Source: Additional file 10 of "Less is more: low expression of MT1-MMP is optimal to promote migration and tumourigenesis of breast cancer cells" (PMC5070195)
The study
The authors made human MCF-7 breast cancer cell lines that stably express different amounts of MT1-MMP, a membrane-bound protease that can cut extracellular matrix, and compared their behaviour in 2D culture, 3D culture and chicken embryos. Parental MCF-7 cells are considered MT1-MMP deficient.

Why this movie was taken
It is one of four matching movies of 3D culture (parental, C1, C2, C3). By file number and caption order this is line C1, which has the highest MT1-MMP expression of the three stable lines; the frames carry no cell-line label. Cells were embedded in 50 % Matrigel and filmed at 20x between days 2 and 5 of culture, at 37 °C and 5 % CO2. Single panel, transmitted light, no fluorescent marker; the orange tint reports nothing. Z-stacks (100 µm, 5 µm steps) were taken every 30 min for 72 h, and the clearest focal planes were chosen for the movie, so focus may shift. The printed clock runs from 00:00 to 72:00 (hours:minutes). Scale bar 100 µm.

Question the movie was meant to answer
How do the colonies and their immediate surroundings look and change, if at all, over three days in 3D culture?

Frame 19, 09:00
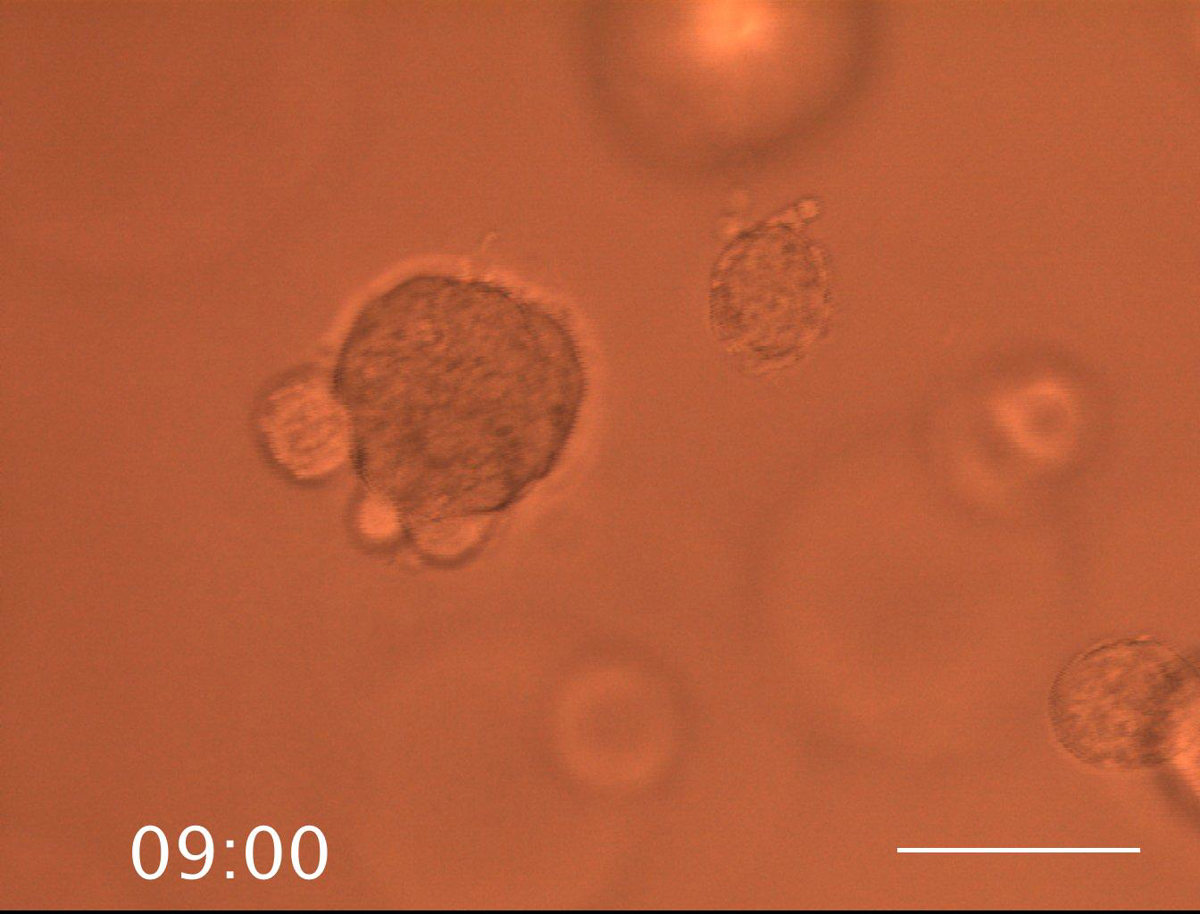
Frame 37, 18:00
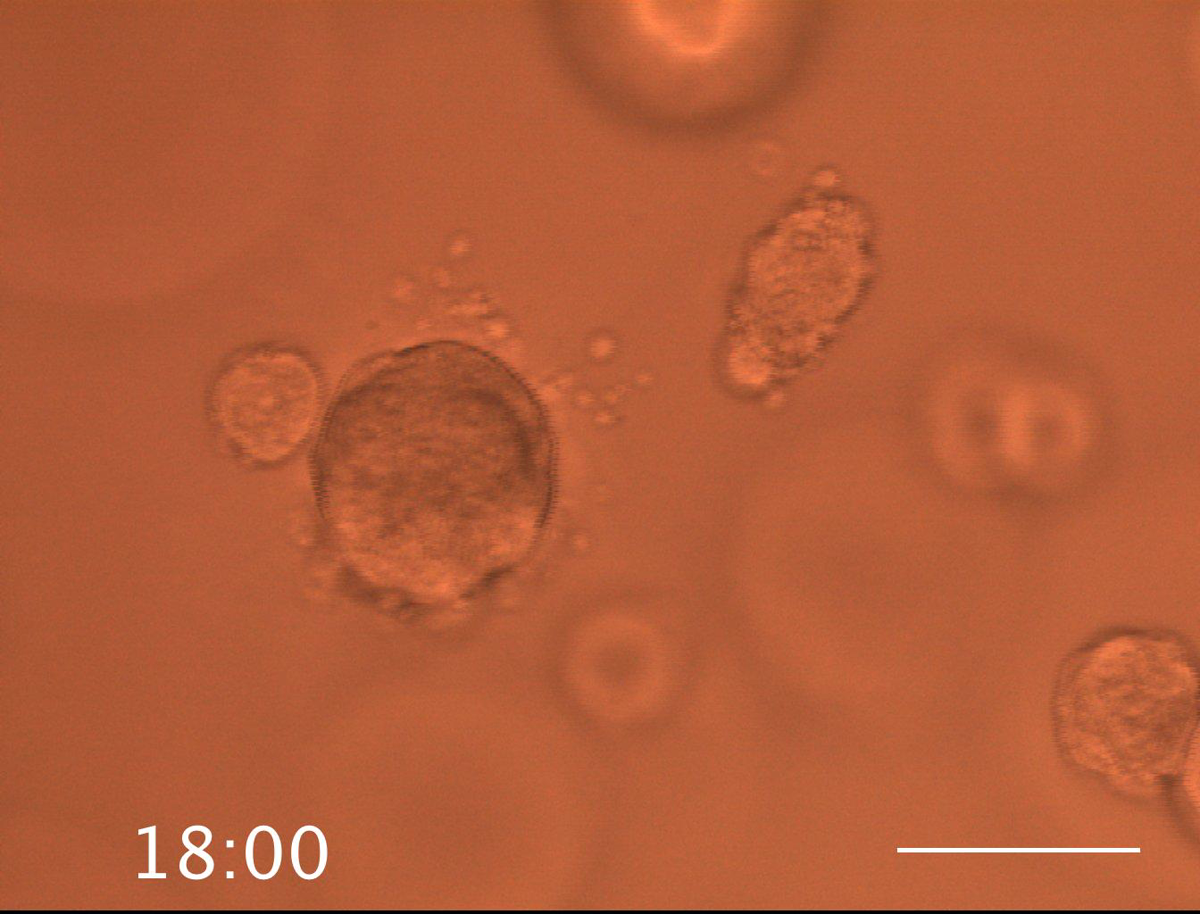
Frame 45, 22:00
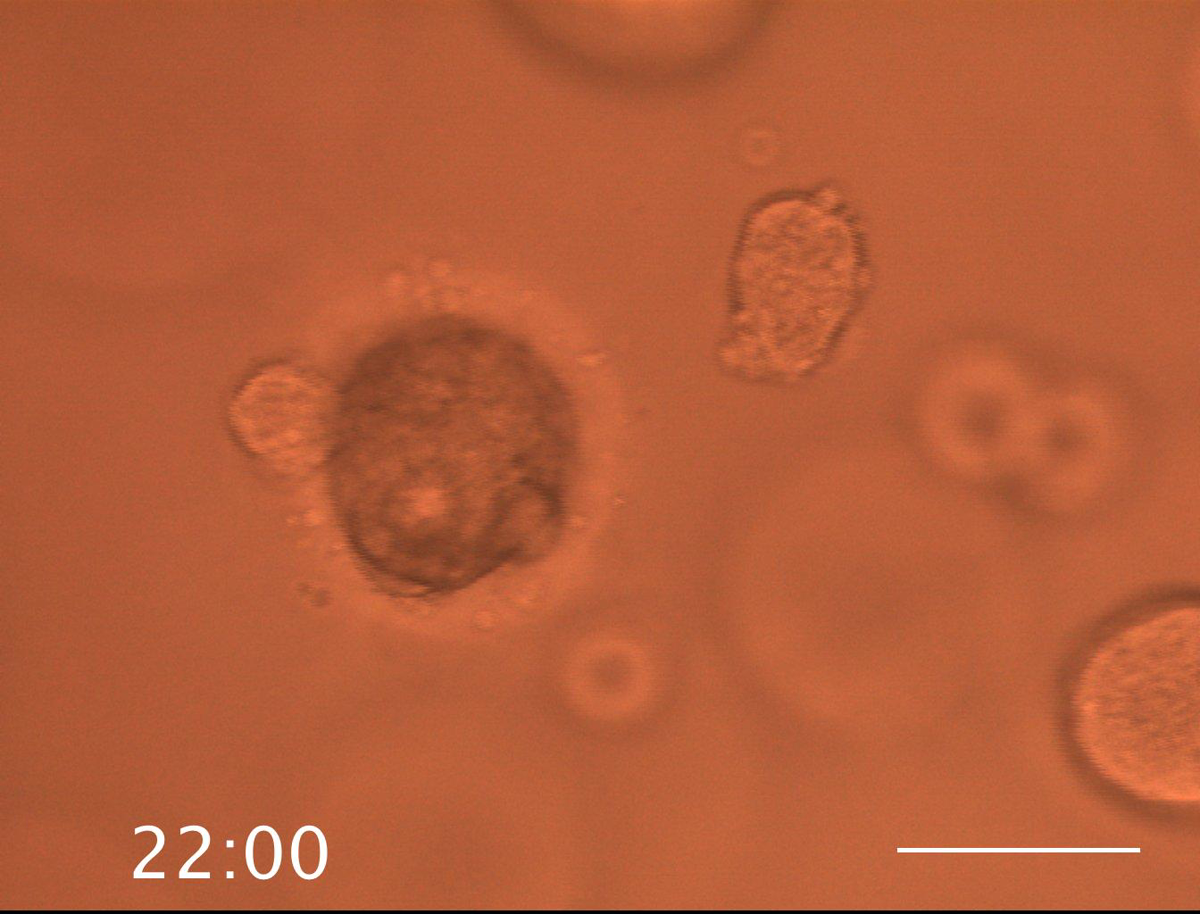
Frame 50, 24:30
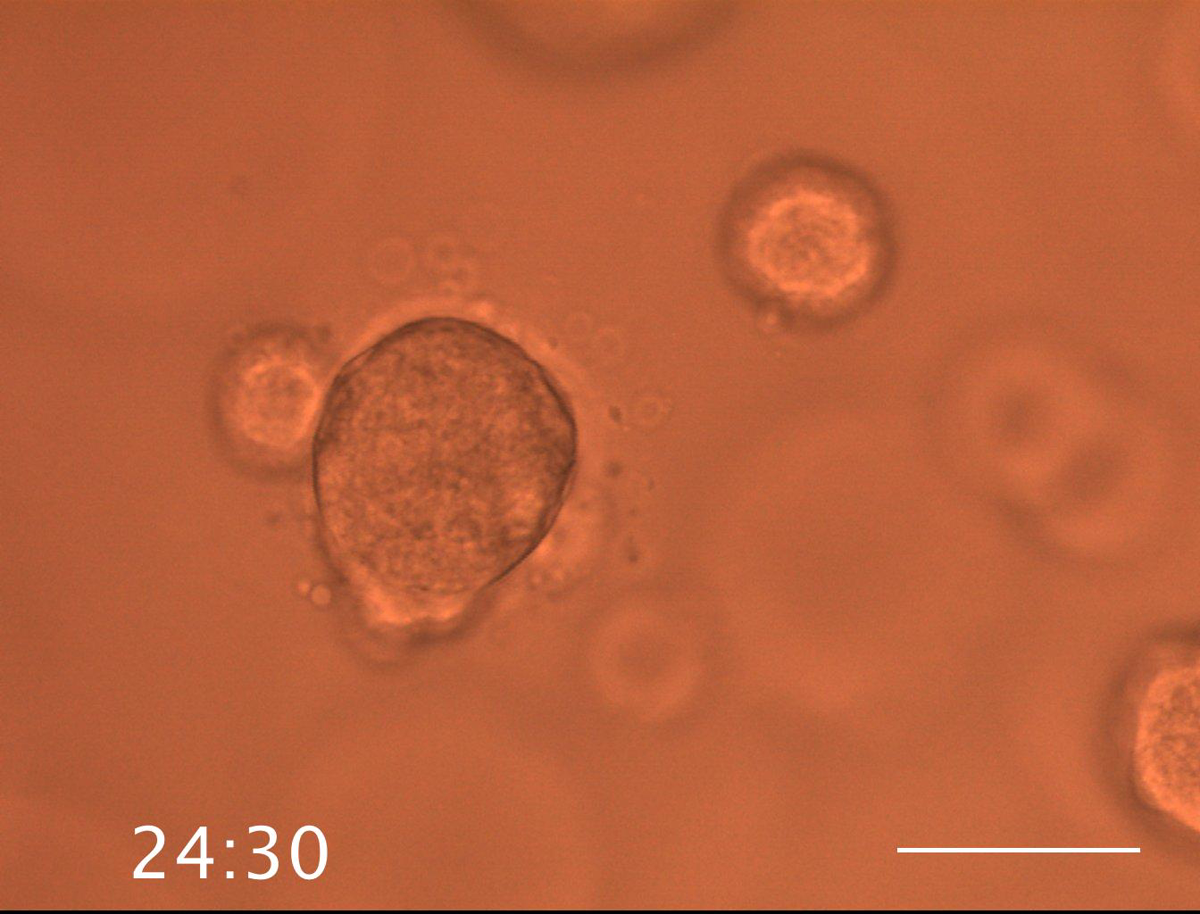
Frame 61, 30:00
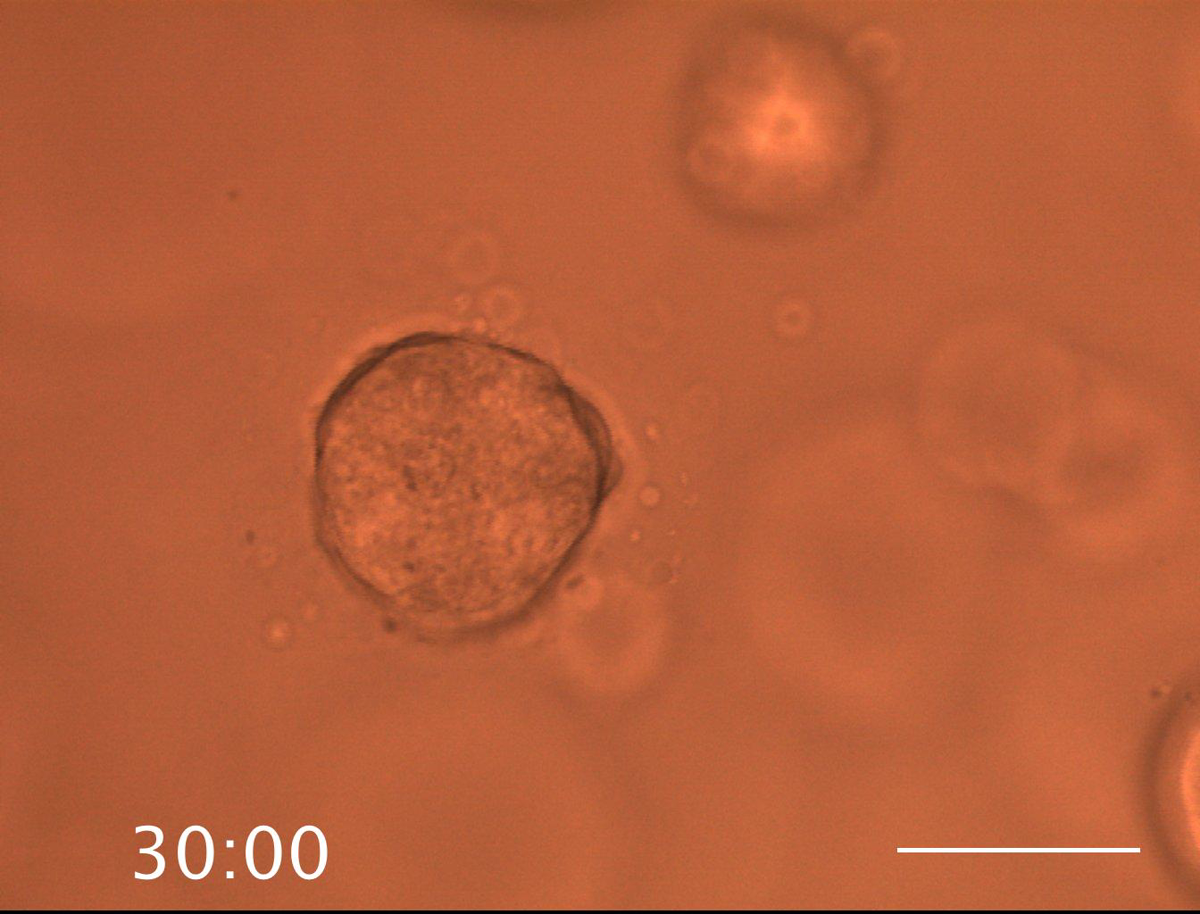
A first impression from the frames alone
Bulging keeps returning to the same pole of the large colony. Seen: the lower pole bulges at 08:00-10:00, tapers to a lobe at 16:00, carries a lobe again at 24:30, comes to a blunt point at 49:00-51:00, forms a multicellular cap at 57:00-61:30, and bears a rounded body then a narrow tip at 63:30-65:30. Between episodes it is rounded or inconspicuous. The notes describe each episode as local and changing in site, but this pole recurs across almost three days. Several neighbouring episodes are roughly 7-9 h apart, although there is a long gap between 24:30 and 49:00, so periodicity is only a suggestion. Inference: a lasting weak spot in the adjacent gel, possibly softened by proteolysis, or a stable polarity or cell subgroup could bias protrusion there. If the colony rotates, recurrence at a fixed laboratory position would favour a property of the gel over one of the cells.

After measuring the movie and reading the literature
Tumour cell colony bulges mostly at one end
In one colony of protease-rich breast cancer cells, bulges favoured the lower end in two long spells about a day apart, with no reliable rhythm, and the return to the same end could be chance.

What decides the mechanism could not be measured: there are no cell labels, no gel marker, no full stacks, and early rotation and stage drift were not recoverable. This is also one colony.

What is seen: a local bulge lies near 102 degrees, just left of straight down, in 102 of 145 frames. Rotating blocks of 4-24 h at random gives 28-42% on average (p 0.0005-0.003), and mask threshold matters little. The lower edge is among the least sharp parts of the margin, so best focus does not explain it.

The history is two long spells rather than a string of episodes. The lower pole is active almost without a break from 0 to 21 h and weak from 21 to 30 h. From 30 to 48 h the main bulge is at about 212 degrees, and the lower pole leads in only 14% of frames. From 48 to 72 h it leads in 90%, as one lasting cap. The listed late cap, rounded body and tip are details of that cap. There is no supported rhythm: p = 0.06 at 7-9 h, where an injected 8 h rhythm was found in 200 of 200 trials.

Is the return to one pole real memory? The two spells peak 12 degrees apart, which chance would give with probability 0.07-0.09. Single-frame knobs at 40.0 and 48.0 h sit at the pole, but 18 such transients occur between 30 and 50 h and only 5 lie at the pole, against about 2.3 expected. Both tests lean towards memory; neither reaches significance.

After 50 h the inner texture does not turn, and a synthetic turn was recovered. A still cap on a still colony cannot separate gel from cells. A fixed soft spot fits poorly, since the tip advances from y 553-649 to 720-769 px, uncorrected for drift. In the matching movies 3 of 8 partial tracks show a preferred angle: two parental, one C3, none of two in C2. Angular preference therefore does not require added MT1-MMP, and the C1 line cannot be singled out from one colony.

The paper counts protrusions and released particles per colony, not their angle or recurrence. The nearest work opened describes transient spheroid protrusions consolidating into a few persistent branches. My reading: persistent outgrowth in one colony, a real overall bias, no rhythm, and a return to the same pole that may be chance. It is a modest case of a known kind.

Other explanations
1) Weak or proteolysed gel (about 0.12). FOR: same laboratory angle; high-MT1-MMP line. AGAINST: tip moves from image y 553-649 px to 720-769 px late, so only a radial track would fit (uncorrected for drift); parental tracks also show preference. No gel marker: untested.
2) Fixed cell subgroup or polarity (about 0.13). FOR: no rotation late. AGAINST: dominance moved to about 212 deg at 30-48 h; early rotation unresolved; no cell labels: untested.
3) Crowding by the left satellite and other neighbours (about 0.1). FOR: open space below in the plane. AGAINST: the satellite is gone from view by about 28 h while the late cap is still below; not tested in 3D.
4) Focus or plane choice (about 0.05). AGAINST: edge sharpness at 90-120 deg is 3.6, 3.5 and 4.6 (early, mid, late), at or near the lowest sector; other colonies prefer other angles. FOR: plane choice could bring single-frame knobs in and out; C3's top colony also favours about 110 deg.
5) Debris read as bulge inflates the upper-right sector at about 12-20 h; it could add to the lower edge in soft-focus frames but not to the late cap, which is seen by eye.

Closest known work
Nearest: PMC13768457 (passages read): MDA-MB-231 spheroids extend, retract and merge transient protrusions until a few dominant branches persist. Same: some sites persist while others retract. Differs: invasive line, branches rather than blunt bulges, no angular statistics. Left as new: only the angle-time description of one MCF-7 C1 colony and a possible, unproven return to one pole.
PMC6175826 (passages read): cyclic protrusions widen an opening in plastic gel without proteases. Differs: single MDA-MB-231 cells; MCF7 did not show the elongated form.
PMC10605924 (passages read): long slender protrusions extend and retract through basement membrane; no site-return test in the passages read.
PMC4114546 (passages read): tumours in gel become ellipsoids of random orientation; whole-body shape, not a pole bulge.
PMC9523704 (passages read): protrusion forces permanently deform gel; no recurrence at a site in the passages read.
PMC5070195: source paper.

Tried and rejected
First outline leaked into satellite and debris before 28 h; replaced. Background registration unreliable before 117 h, not used. Checks gave no output and were rerun lighter (21, 22). A 7-9 h rhythm: not supported (23). Sharp-edge bias: rejected (28). Knobs at 40 and 48 h as evidence of memory, used in my first draft: weakened, because 18 such transients occur and 13 lie elsewhere (39). 'Preference in 3 of 3 movies', in my first draft: withdrawn; 3 of 8 tracks in 2 of 3 movies pass (39).

